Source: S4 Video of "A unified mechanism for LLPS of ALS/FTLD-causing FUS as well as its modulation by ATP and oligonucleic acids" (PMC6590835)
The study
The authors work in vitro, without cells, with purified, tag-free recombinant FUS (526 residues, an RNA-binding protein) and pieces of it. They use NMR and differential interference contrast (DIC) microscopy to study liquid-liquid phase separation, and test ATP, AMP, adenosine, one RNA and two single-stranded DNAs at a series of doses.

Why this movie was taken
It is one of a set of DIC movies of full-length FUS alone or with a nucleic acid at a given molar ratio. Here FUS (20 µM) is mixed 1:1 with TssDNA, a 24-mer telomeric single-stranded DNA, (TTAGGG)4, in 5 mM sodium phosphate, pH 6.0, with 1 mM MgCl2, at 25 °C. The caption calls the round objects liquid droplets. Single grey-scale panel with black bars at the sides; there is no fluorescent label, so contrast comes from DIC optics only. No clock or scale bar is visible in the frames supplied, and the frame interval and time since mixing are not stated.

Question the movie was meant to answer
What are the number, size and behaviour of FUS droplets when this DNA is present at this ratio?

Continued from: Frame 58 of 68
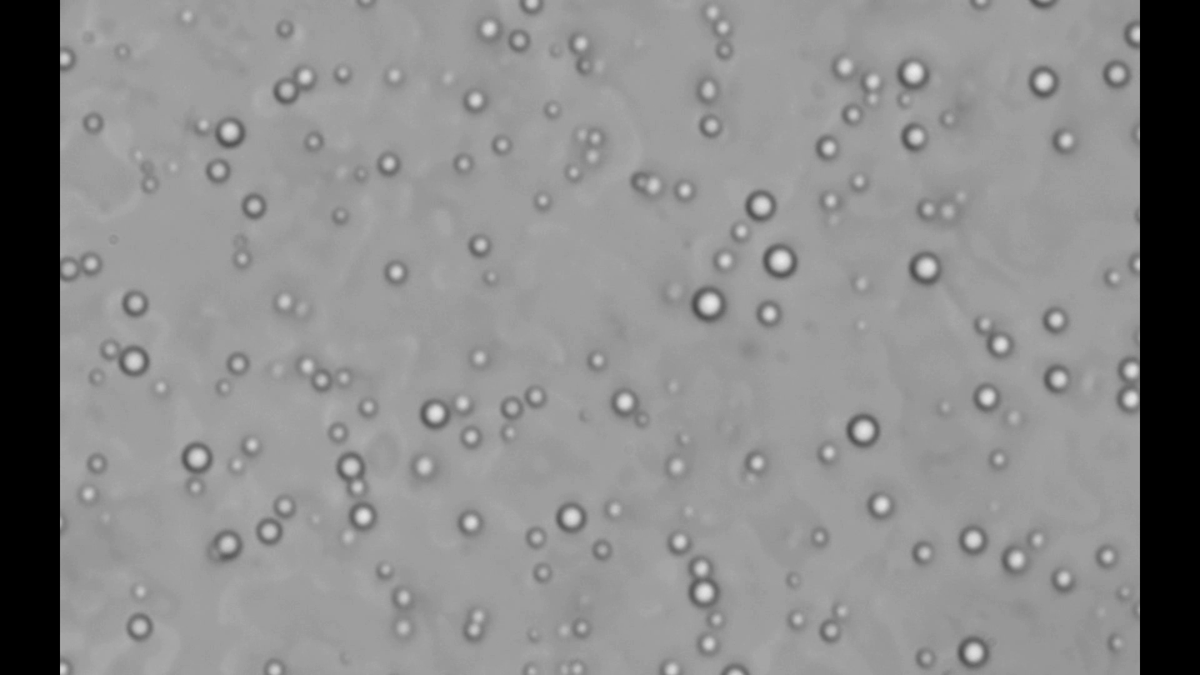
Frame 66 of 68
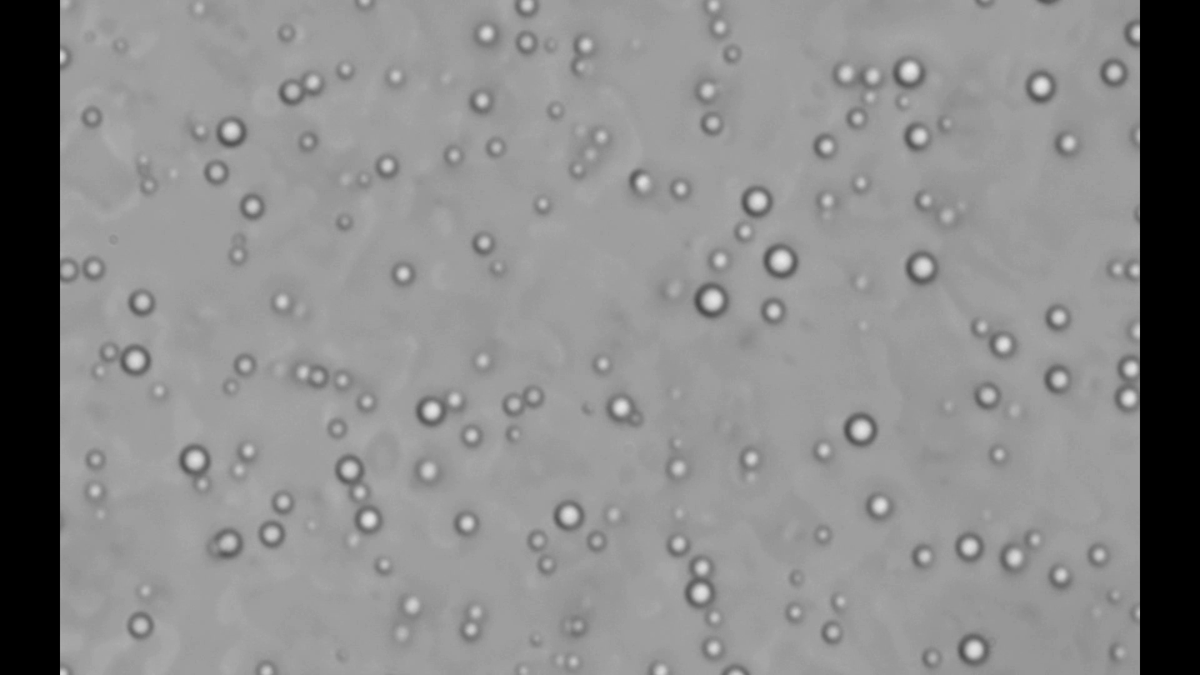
The FUS-DNA droplets still meet and part without a clear merger. The pair left of the large central droplets, which had just shown two centres, closes up again into one nearly round outline with a faint shoulder. Having already reopened after looking like this, it most likely holds two droplets passing at different depths. Fusion cannot be excluded so close to the end of the movie.

Brownian motion brings other neighbours together. A small droplet closes onto the rim of a mid-sized one just below centre, another nears a large droplet left of it, and two faint droplets near the bottom overlap. A small pair left of centre nearly blends, then regains two distinct centres. The large-small pair low in the centre swings slightly past upright at almost constant spacing, fitting loose, mobile adhesion or a doublet turning as one body.

Large droplets keep their size and small ones persist, so the condensed phase formed with equimolar DNA shows no detectable dissolution or ripening over this short recording.

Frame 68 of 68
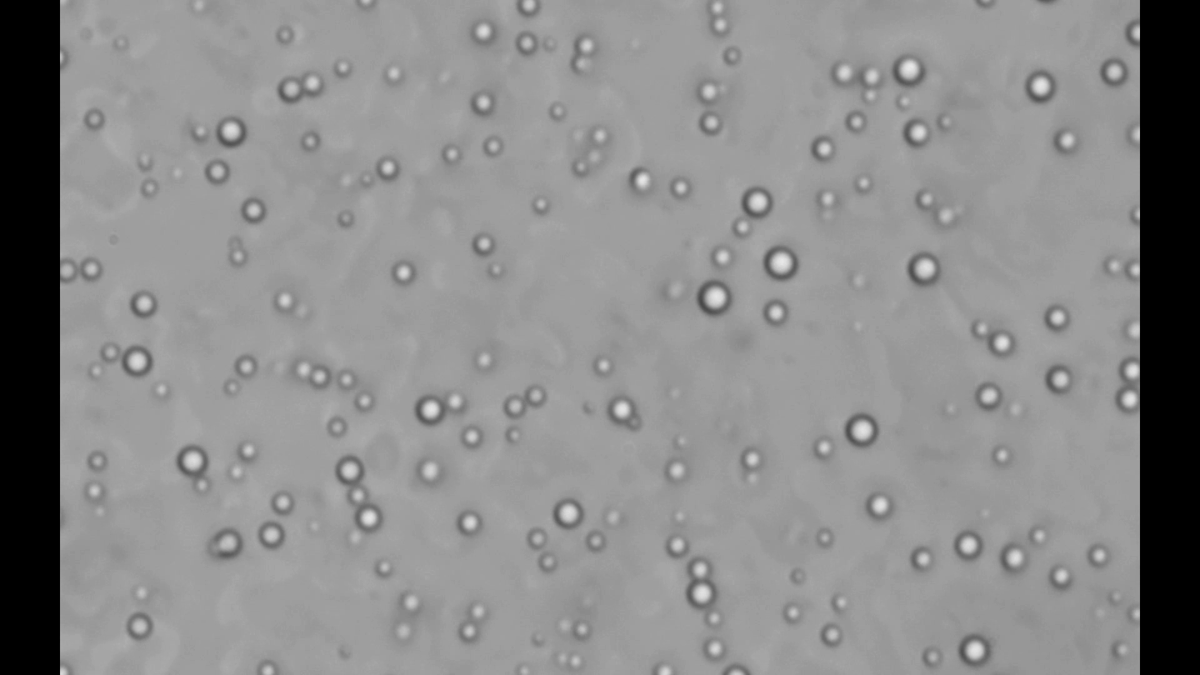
The FUS-DNA droplets end the movie as they began, as a Brownian suspension without a confirmed merger. One open encounter is settled: the two faint droplets that overlapped near the bottom now sit apart with separate outlines, so they had not fused. Elsewhere, a small droplet between the large central ones moves closer to the upper one's rim. The small companion of the mid-sized droplet just below centre slides slightly around its rim, and the large-small pair low in the centre stays close, both without rounding into one body. These shifts come in one step because only every second frame is a new image, not because motion bursts.

The compact pair left of the large central droplets remains unresolved. About 150 droplets are still in view, large ones keep their size and small ones persist, so the condensed phase formed with equimolar DNA is steady on this timescale. Rare true contacts or a charged surface barrier could each explain the lack of fusion; DIC cannot separate them.

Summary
FUS, probably with bound telomeric DNA, forms a dense liquid phase held together by many weak contacts. In other work these include tyrosine-arginine contacts [PMC5927716], to which DNA can add bridges or compete for arginines. Time can be given only as frame number, and only every second frame is a new image. At frame 1 demixing had already happened, leaving about 150 round droplets of roughly threefold range in diameter. By frame 6 one small droplet beside a large one had vanished, but no visible neighbour grew or shifted toward it, so coalescence is unlikely. Throughout, Brownian motion reshuffled neighbours: mean squared displacement grew almost linearly with time, and was about half as large for the largest droplets as for small ones. Several apparent unions reopened (frames 22-30, 38-44 and 50-58), so they were probably overlaps in depth. Around frame 50 a shared shift and slight softening reflected stage and focus. By frame 68 number and sizes showed no trend, so neither ripening nor dissolution was detected.

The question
With equimolar TssDNA, FUS forms numerous separate, round droplets: about 150 in view, mostly small with a minority of large ones. Number and size distribution stay constant, and droplets diffuse and pass one another with no confirmed fusion. The companion movies, judged the same way, show about ten droplets for FUS alone and about as few, mostly tiny, at 1:5 TssDNA. Promotion at 1:1 and dissolution in excess therefore fit this set, and agree with a review reporting enhanced condensation at 1:1 [PMC11346406]; single fields and different focus make the ratio approximate. One case stays open: the compact pair left of the large central droplets, nearly round at frame 68. Without a scale bar or clock, absolute sizes and rates cannot be judged. Liquidity is supported only by roundness.

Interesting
1. Close droplets rarely, if ever, fuse. Charged FUS-DNA surfaces could resist merging, since surface properties govern condensate stability against coalescence in other systems [PMC11053090], or true contacts may be rare. The pattern is fairly sure, the cause unsure. Confocal z-stacks, zeta potential, a salt series and pushing droplets together with optical tweezers would separate these.

2. A few neighbours stay associated. The large-small pair low in the centre turns through about 28 degrees over frames 1-68, while its spacing varies by only about a third as much as that of unrelated pairs; none of nearly 700 distant pairs of similar size stayed so steady. Two droplets at the right edge hold their spacing even more tightly, but both also move little, so they may be attached to the glass. Adhesion at least for the first pair is likely; whether it is mobile or rigid is unknown. Tracking in three dimensions against size-matched beads, and labelled droplets whose rotation can be seen, would test it.

3. The droplet lost by frame 6 probably did not coalesce. Fusion should have widened the large neighbour by about 8%, or the equal-sized small one by about a quarter, and pulled its centre toward the lost droplet; neither was seen. Escape from focus is likelier, but the loss is abrupt, so confidence in the cause is low. Faster z-stacks would show where such droplets go.

